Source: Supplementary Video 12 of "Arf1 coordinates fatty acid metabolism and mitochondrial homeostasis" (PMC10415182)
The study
The authors use budding yeast (Saccharomyces cerevisiae) and human cells to ask how Arf1 affects mitochondria and lipid metabolism. Arf1-11 is a temperature-sensitive yeast mutant with three substitutions (K38T, E132D, L173S); 37 °C is its restrictive temperature.

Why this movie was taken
It tests what happens when Arf1-11 is held at the endoplasmic reticulum (ER). Arf1-11 without its N-terminal 17 residues is fused to GFP and anchored to the ER via Sec66, in yeast lacking normal ARF1. Tom70-mCherry marks mitochondria. Cells were shifted to 37 °C, by the methods for 30 min. Companion movies show ER-anchored normal Arf1 and the 23 °C condition. The file opens with a title card; the movie is one greyscale panel, presumably Tom70-mCherry (the channel is not stated). The authors' key is white for fission and yellow for fusion. Fusion/fission movies were recorded over 2 min; frame interval and scale are not given, and many file frames are repeats.

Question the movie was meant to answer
What do mitochondria look like, and do they fuse or divide, in cells with ER-anchored Arf1-11 at 37 °C?

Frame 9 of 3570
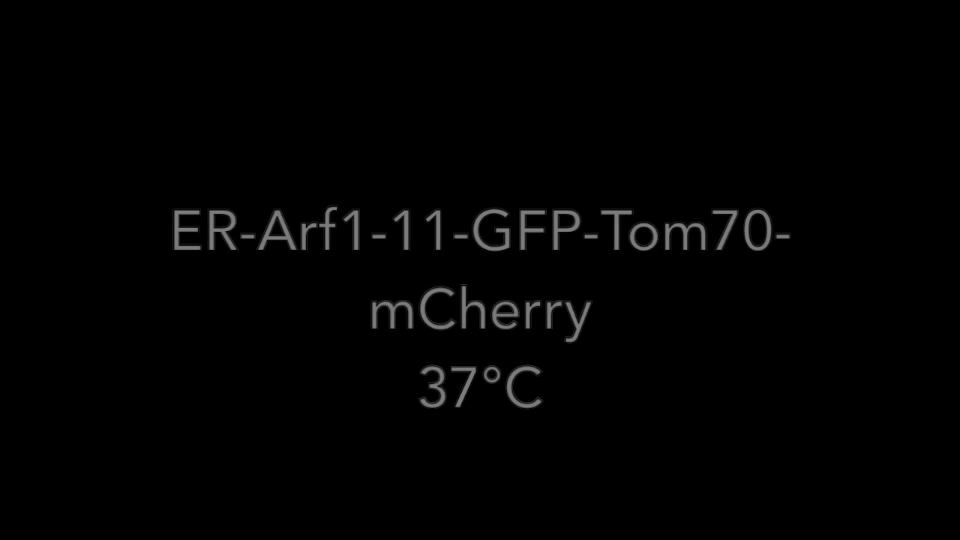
Budding yeast normally keep their mitochondria as a branched tubular network beneath the cell cortex, balanced by two opposing processes. Fzo1 and Mgm1 fuse outer and inner membranes respectively, while the dynamin Dnm1, recruited through Fis1 and its adaptors, constricts and divides tubules, often where ER tubules cross them. Tom70, an outer-membrane import receptor, lets mCherry outline these organelles.

Arf1 is a GTPase best known for recruiting COPI coats at the Golgi; GTP binding normally exposes its myristoylated N-terminal helix, which inserts into membranes. Earlier yeast work also linked Arf1 to mitochondrial shape and to Fzo1 turnover. Here the mutant lacks that helix and is held on the ER by Sec66, a subunit of the Sec63 translocation complex, so it should not cycle freely between membranes. The experiment therefore asks whether Arf1-11 acting from the ER is enough to alter mitochondria at its restrictive temperature, perhaps through ER–mitochondria contacts or lipid supply. Global heat stress is another possible influence, which the companion movies help to separate.

The cells' state cannot yet be judged: this frame is only the title card naming the strain and 37 °C, so it shows no mitochondria, fusion or fission.

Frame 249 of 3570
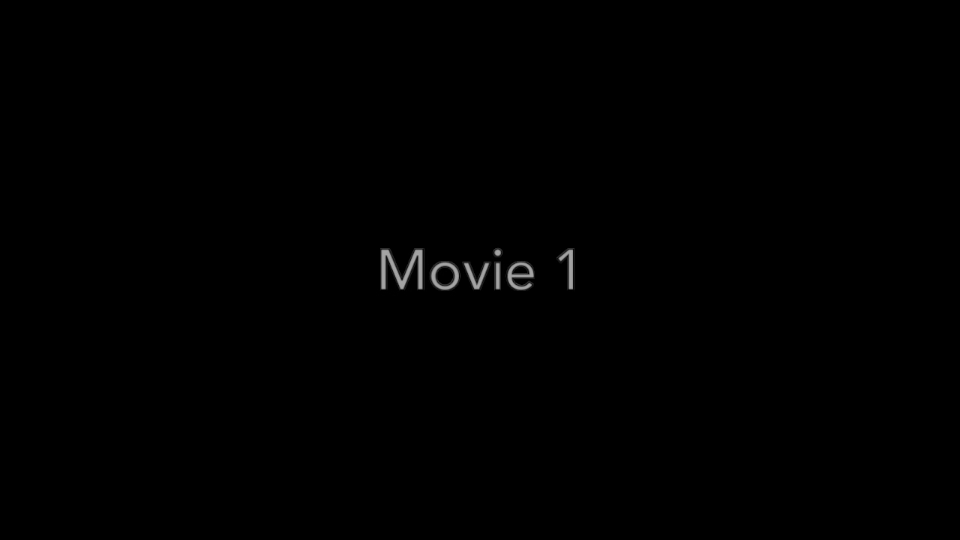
The yeast are still out of view, so this interval adds nothing about how their mitochondria behave; the strain title has only given way to a card reading "Movie 1". That label suggests the file joins more than one recording of this strain, so later changes in the mitochondria may reflect a switch to different cells rather than a response over time.

When cells appear, they should already have spent about 30 min at 37 °C, according to the methods. The first image will therefore show a mitochondrial network that has already had time to remodel, not the onset of the response. A two-minute recording can catch individual Dnm1-driven divisions or Fzo1/Mgm1-driven fusions, which in other yeast work occur on a scale of minutes, but it can only hint at the longer-term balance between them.

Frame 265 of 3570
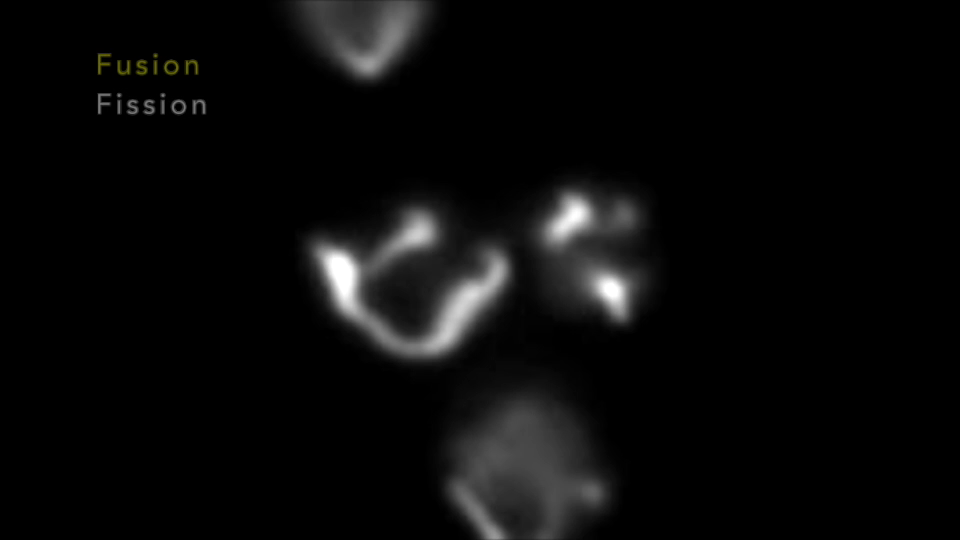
The mitochondria in these cells are neither one evenly branched network nor uniformly broken into dots. In the central cell, Tom70-mCherry (presumably the channel shown) traces a long tubule curving around a dark interior, probably along the cortex with vacuole and nucleus inside. Enough fusion has therefore occurred, or little enough division, to keep an extended tubule after the 37 °C shift.

That tubule has thick, bright stretches joined by thinner ones, and a slender arm ends in a bulb. The thick parts could be swollen or clustered mitochondria, or tubules overlapping in projection. The thin parts are possible Dnm1 sites, but thinning alone is not division. The neighbouring cell or bud has short, compact pieces, which may be fragments or parts of a network leaving the focal plane.

Another cell has a diffuse haze around faint tubules, perhaps out-of-focus mitochondria or signal in the vacuole or cytosol. No fusion or fission is marked yet, so this is the starting state.

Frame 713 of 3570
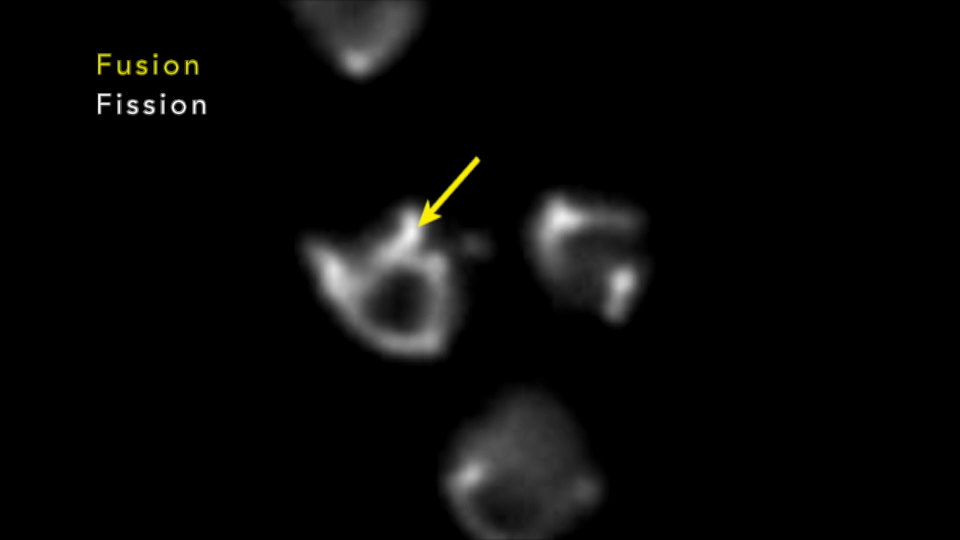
The central cell appears to be joining two parts of its mitochondrial network, so ER-anchored Arf1-11 at 37 °C does not obviously abolish fusion. The free end of the long curved tubule first bends inward, then sweeps toward the bulb-tipped arm and meets it. The gap is gone before the end of the interval and the loop remains closed while tightening around the dark interior, as expected of a lasting join rather than a brief touch. The authors mark this site as fusion.

Fzo1 probably tethers and merges the outer membranes, followed by Mgm1 at the inner ones. Tom70 only reports the outer membrane, so close apposition or overlap could look similar and matrix mixing is untested. Actin-based transport or cortical tethers may have moved the tubule.

A short tail beyond the junction becomes a faint separate spot, either a fragment or a tubule leaving focus; it is not marked as fission. The neighbour's compact pieces now include a curved tubule, favouring a network partly out of plane over stable fragments.

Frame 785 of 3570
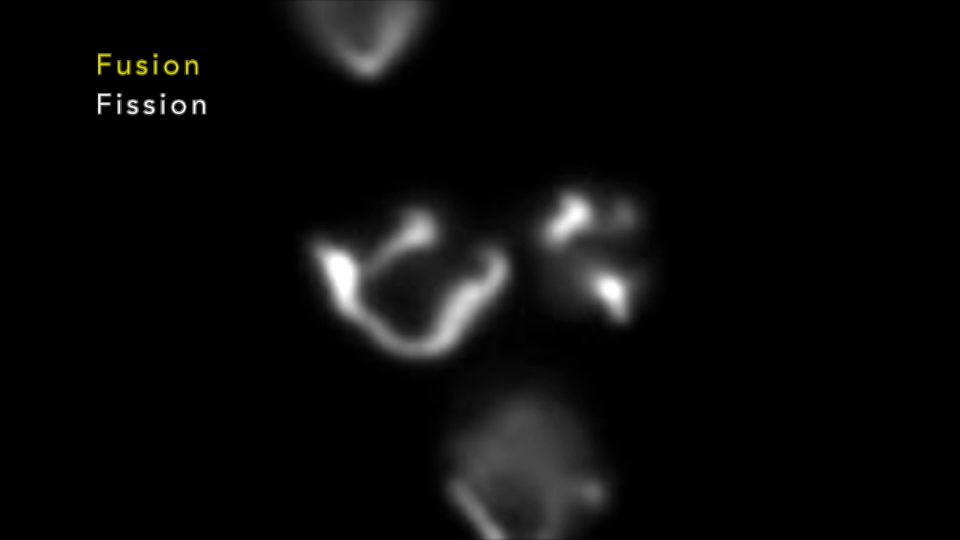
The joined tubules in the central cell stay connected for the rest of this recording, which supports a stable fusion over a passing touch. Tom70 signal concentrates at the junction and then stretches from the arm down into the former free tubule. That could be outer membrane being drawn through a continuous tubule, as merger by Fzo1 would allow, but two tubules stacking or rotating into focus would look much the same. Meanwhile the opposite link, from the arm's base to the far side of the loop, dims in the last few time points, so the ring is no longer evenly closed there; tilting out of focus is more likely than a cut, and no fission is marked. The faint spot beside the loop neither rejoins nor moves away, so its origin is still unresolved.

The sudden open loop at the end is probably not fission. Every cell changes at once, the fusion mark disappears, and the central cell regains its starting form: a long curved tubule with a free end and a separate bulb-tipped arm. The sharper, brighter mitochondria also fit a return to an earlier, less bleached time point. The recording has most likely restarted, so what follows may repeat the same fusion and should not be counted as a second event.

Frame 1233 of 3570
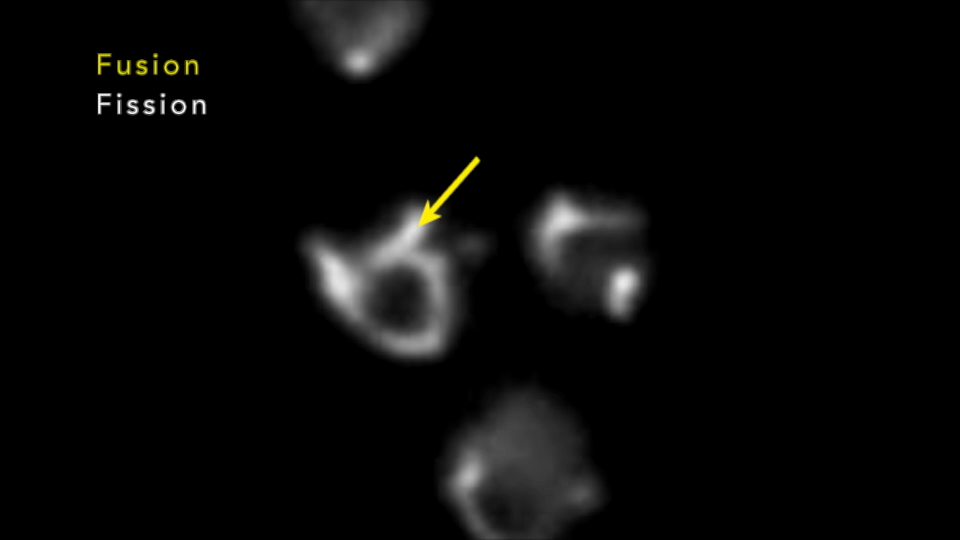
The central cell repeats the tubule joining already described, in the same order and with the same changes in its neighbours, so this is almost certainly a replay and the count stays at one marked fusion. As in the first showing, the fusion mark appears well before contact, so it shows the site and not the moment.

The tubule's free end stays apart from the arm at first, hooks inward, then closes the gap within two or three time points. A side branch is left pointing outward, near where the tubule's bend had been. The join is therefore probably a three-way junction, with part of the tubule perhaps still held at the cortex while the rest is pulled inward. Such junctions are how Fzo1- and Mgm1-driven fusion builds branched networks in yeast.

The branch is still connected after contact, and only later fades to a detached spot as the loop tightens. This makes a Dnm1 cut possible, but tilting out of focus fits equally well, and no fission is marked.

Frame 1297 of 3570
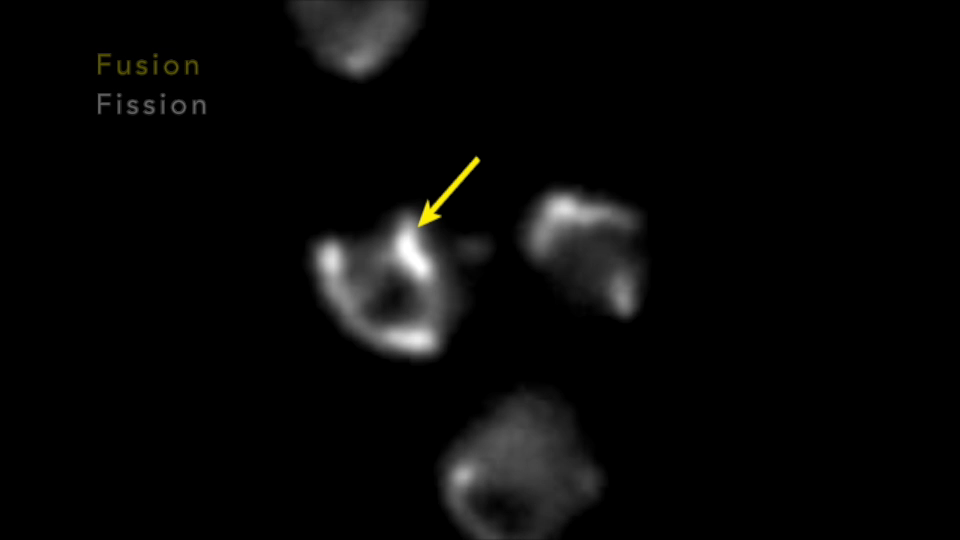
The central cell keeps its two tubules joined to the end of the replay, but the original link from the arm to the far side of the network weakens. Tom70 signal first gathers into a short, bright block at the junction. Near the end it abruptly extends down into the former free tubule, while the strand from the arm's base to the opposite tubule dims toward haze without clearly breaking.

This could be a change of partners, with the arm fusing to one tubule and then losing the other, which would need a Dnm1 cut. More likely, the strand has tilted out of focus: the neighbour's lower piece dims at the same stage, and no fission is marked. Even so, the arm's lasting continuity with the tubule supports real fusion, although Tom70 cannot show whether the inner membranes merged. The detached spot stays put, neither rejoining nor moving away.

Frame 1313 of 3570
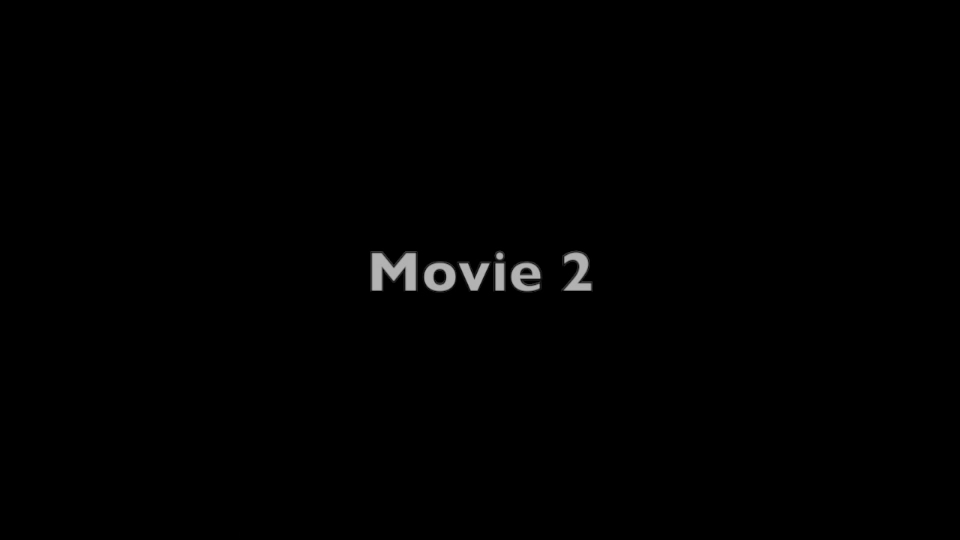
The first group of cells has left view with its mitochondria still joined at the marked site, and a "Movie 2" card now confirms that the file combines separate recordings. Movie 1 therefore gives one author-marked fusion, shown twice, and no marked fission. That shows ER-anchored Arf1-11 at 37 °C still permits at least one apparent fusion, but one event in one cell cannot give a rate or show that fission is blocked. In yeast generally, losing Dnm1 activity leaves interconnected nets, while losing Fzo1 leaves fragments; the central cell's extended tubule argues against a complete loss of fusion but does not tell whether division is slowed.

The next cells will probably be a different field of the same strain, so any difference in their mitochondria should be read first as variation between cells, not as a later stage of the response. A marked division there would show that the fission machinery also remains active.

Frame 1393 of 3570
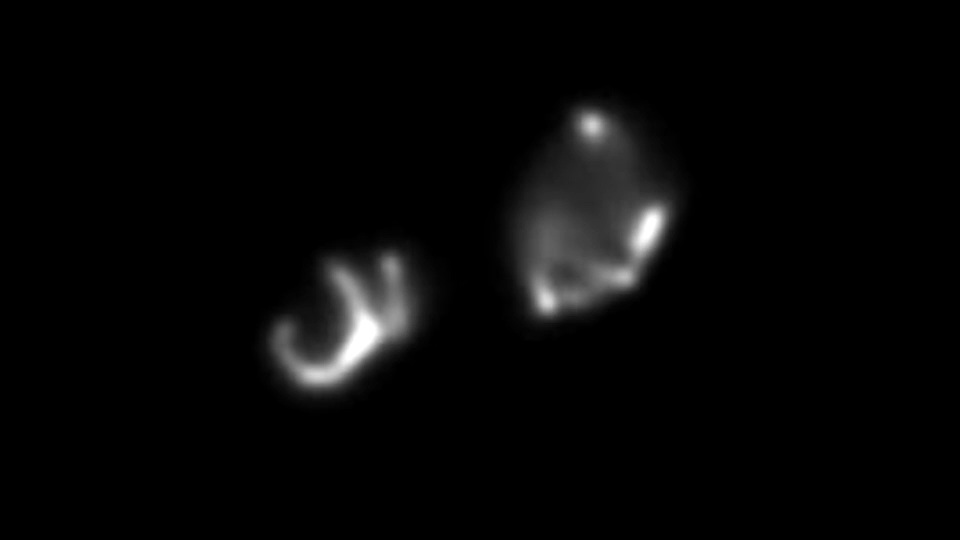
The mitochondria in this second group of cells also keep long, connected tubules after the 37 °C shift, so the extended tubule in Movie 1 was not peculiar to one cell. In the smaller cell, Tom70-mCherry outlines a hooked tubule that thickens into a bright three-way meeting point, with one arm curving back over a dark interior. A fainter upright tubule touches that point from the side, perhaps in a neighbouring bud, or in the same network but slightly out of focus.

The larger cell looks more broken up: an isolated spot at one end, a bright rod at the side, and beaded pieces around the base that almost close a small loop. A faint neck runs from the rod to the base, so those two are probably one tubule, narrowed or slightly defocused between them. Haze probably comes from mitochondria above or below focus, which could link the other pieces too, so fragmentation is not established. The weak strand between the beads at the base is a possible fission or fusion site, but nothing is marked yet; this is only a starting state.

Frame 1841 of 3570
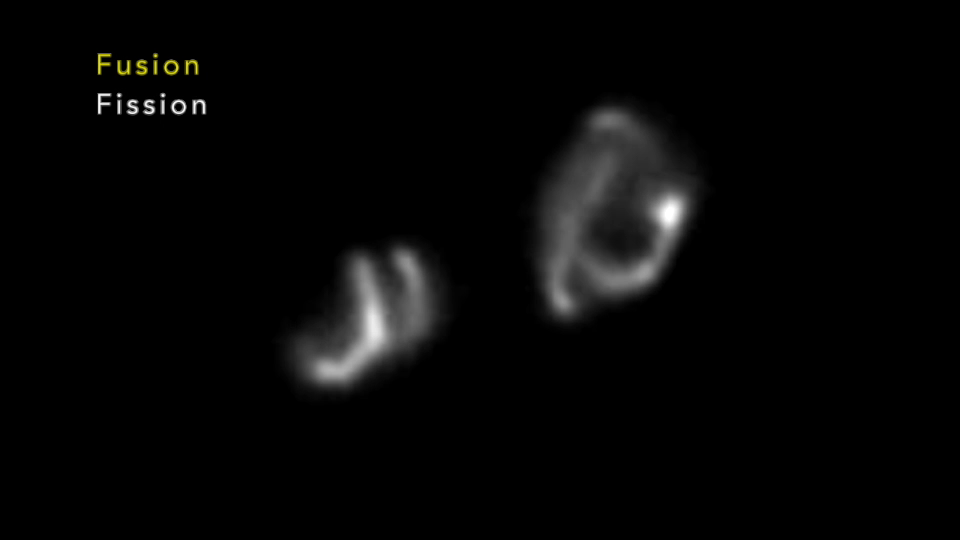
The larger cell joins its isolated polar mitochondrion to the rest of its network, a second author-marked fusion with Arf1-11 held at the ER. The polar spot first resolves into a short cortical arc, while a bright-tipped tubule from the base appears along the opposite flank. Over about five time points its tip curls round the cortex and meets the arc, probably through actin-based movement or elongation, with Fzo1 merging the outer membranes. Just before this, the tubule's foot joins a basal strand, closing a small triangle for about seven time points, and then loses it as the tip moves off; neither step is marked here. Much of this cell's earlier fragmented look came from focus, since the rod and base now form one curved tubule.

The polar join is less secure than Movie 1's. It lasts for some eighteen time points, about half a minute if one showing spans the two-minute recording. The tip then slides inward beneath the arc, and by the end the tubule fades short of it, as the fusion mark disappears. Brief contact without merger, later Dnm1 division or tilting out of focus could each explain this; no fission is marked.

In the smaller cell, the side tubule's upper part swings away from the bend, but its lower end keeps a hazy link, so overlap and a real junction both remain possible.

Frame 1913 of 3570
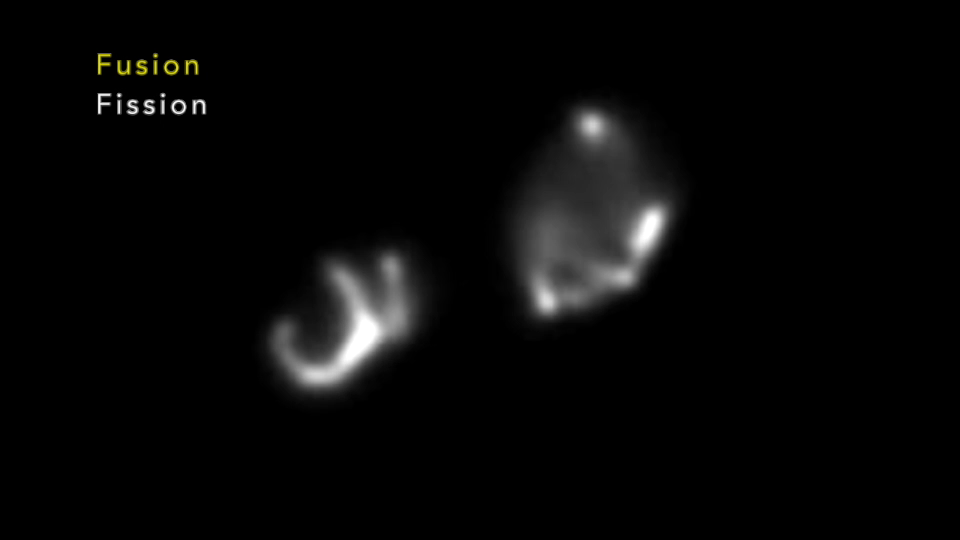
The larger cell swings its basal tubule back toward the foot of its flank tubule, so a gap that had stood open at the base narrows sharply and Tom70 signal bridges much of it again. The side link higher on the flank tubule fades as this happens, so the base has probably tilted or dropped as a whole, and a new connection, close apposition or a change of focus would look alike; no fusion is marked. The foot brightens, and at the end the bright tip across the cell spreads into a more even tubule; bending, focus or movement of outer membrane along the tubule could each explain these changes. The marked polar join is not re-established before this recording ends: the flank tubule still fades short of the arc, so either the contact was transient or the connection lies out of focus. No fission is marked.

In the smaller cell, the lower end of the side tubule brightens and draws in against the bend, which it never clearly left. A hidden link at that end is therefore as likely as simple overlap, though no fusion is marked.

The abrupt last change is probably a replay, because both cells regain their starting forms together, with the isolated polar spot, side rod and hooked tubule. It is not fragmentation, and any repeated join should not be counted twice.

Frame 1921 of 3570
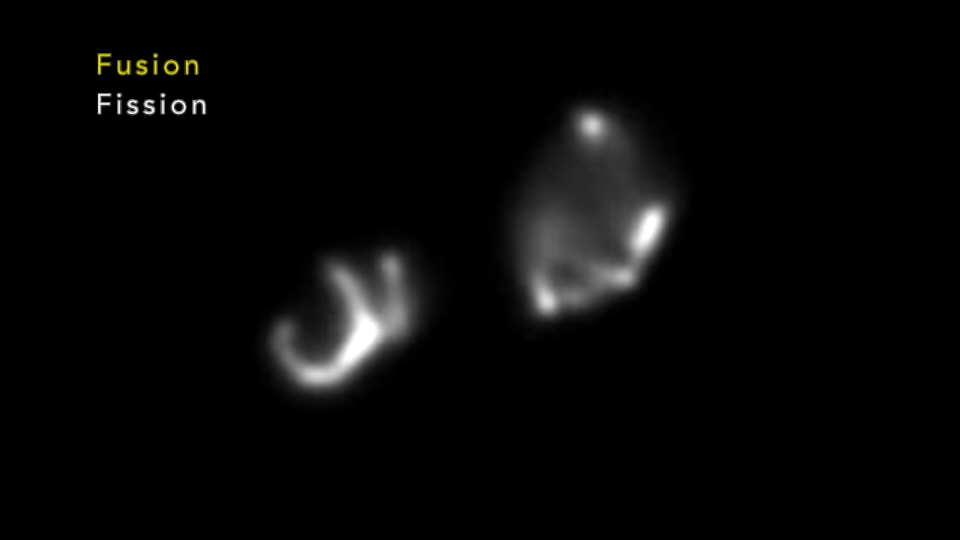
The mitochondria in both cells do not visibly change over this interval. The larger cell keeps its isolated polar spot, side rod and beaded base, while the smaller cell keeps its hooked tubule with the side tubule against the bend. Living tubules usually shift a little between time points, so this is most likely one time point held over repeated file frames, and the stillness says nothing about whether Arf1-11 at the ER slows mitochondrial movement. It also fits the replay reading, so the count stays at one marked fusion in this field and no marked fission.

The faint neck between the larger cell's rod and base is still there. It could be a Dnm1 constriction or just a narrow, slightly defocused stretch, and it does not divide here.

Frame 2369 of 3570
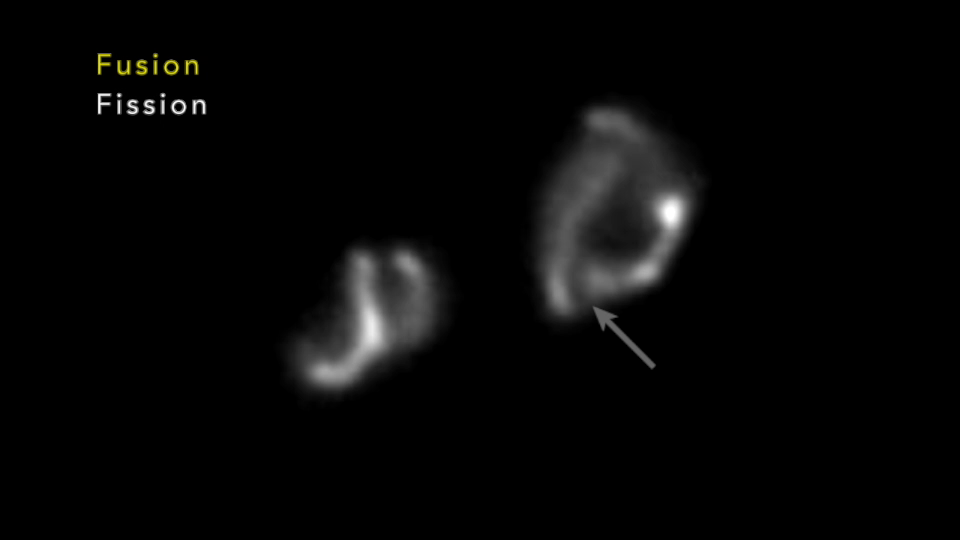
The larger cell makes and then breaks a connection at its base, so division as well as fusion appears to operate with Arf1-11 held at the ER. This is the same sequence replayed with a different site marked, so my earlier count of one fusion and no fission for this field no longer holds: it is now two marked fusions and one marked fission.

The flank tubule's foot begins faintly linked to the basal strand, stands apart from it for several time points, then meets it and closes a small triangular loop, presumably through Fzo1. That join lasts about seven time points, roughly 15 s if one showing spans the two-minute recording. The strand then lets go, just before the flank tubule's tip reaches the polar arc. Dnm1 probably made the cut, perhaps helped by tension as the tip moves off, though tilting of the loop could also hide the strand. The gap stays open for nearly thirty time points, close to a minute on the same reckoning, which argues against a momentary dimming.

The cut does not immediately fragment the network, because a junction higher on the flank tubule still links it to the base. By the end that link also fades, through a second break or loss of focus.

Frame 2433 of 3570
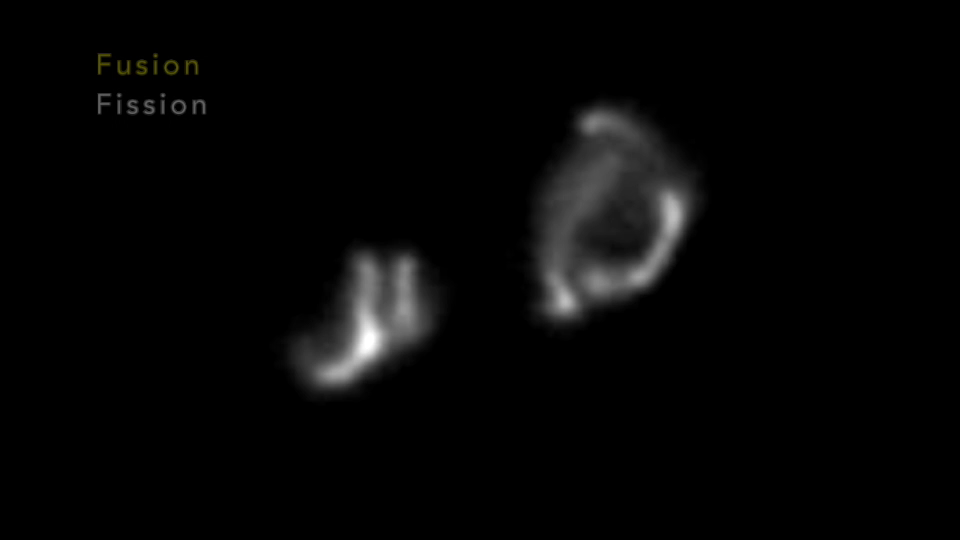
The larger cell does not hold its marked division clearly open to the end: the base swings back toward the flank tubule's foot, and Tom70 signal across the gap recovers to about the level it had during the earlier join. A slight dip remains between them, so this may be renewed contact or a real reconnection, or two ends lying too close together for the microscope to separate. The fission mark disappears as the gap narrows, and no rejoining is marked. The long open phase before this still favours a real separation, but it no longer looks like a lasting one. The foot suddenly brightens, then broadens, probably as it tilts toward the viewer or meets the basal end. The tubule still fades short of the polar arc.

Across the cell, the bright tip spreads into an evenly lit tubule, as when a compact or upright end unfolds into the focal plane. In the smaller cell, the side tubule straightens and its lower end brightens against the bend, with signal bridging the two, so a hidden junction there remains possible.

These movements replay the earlier ending, so the field's count stays at two fusions and one fission.

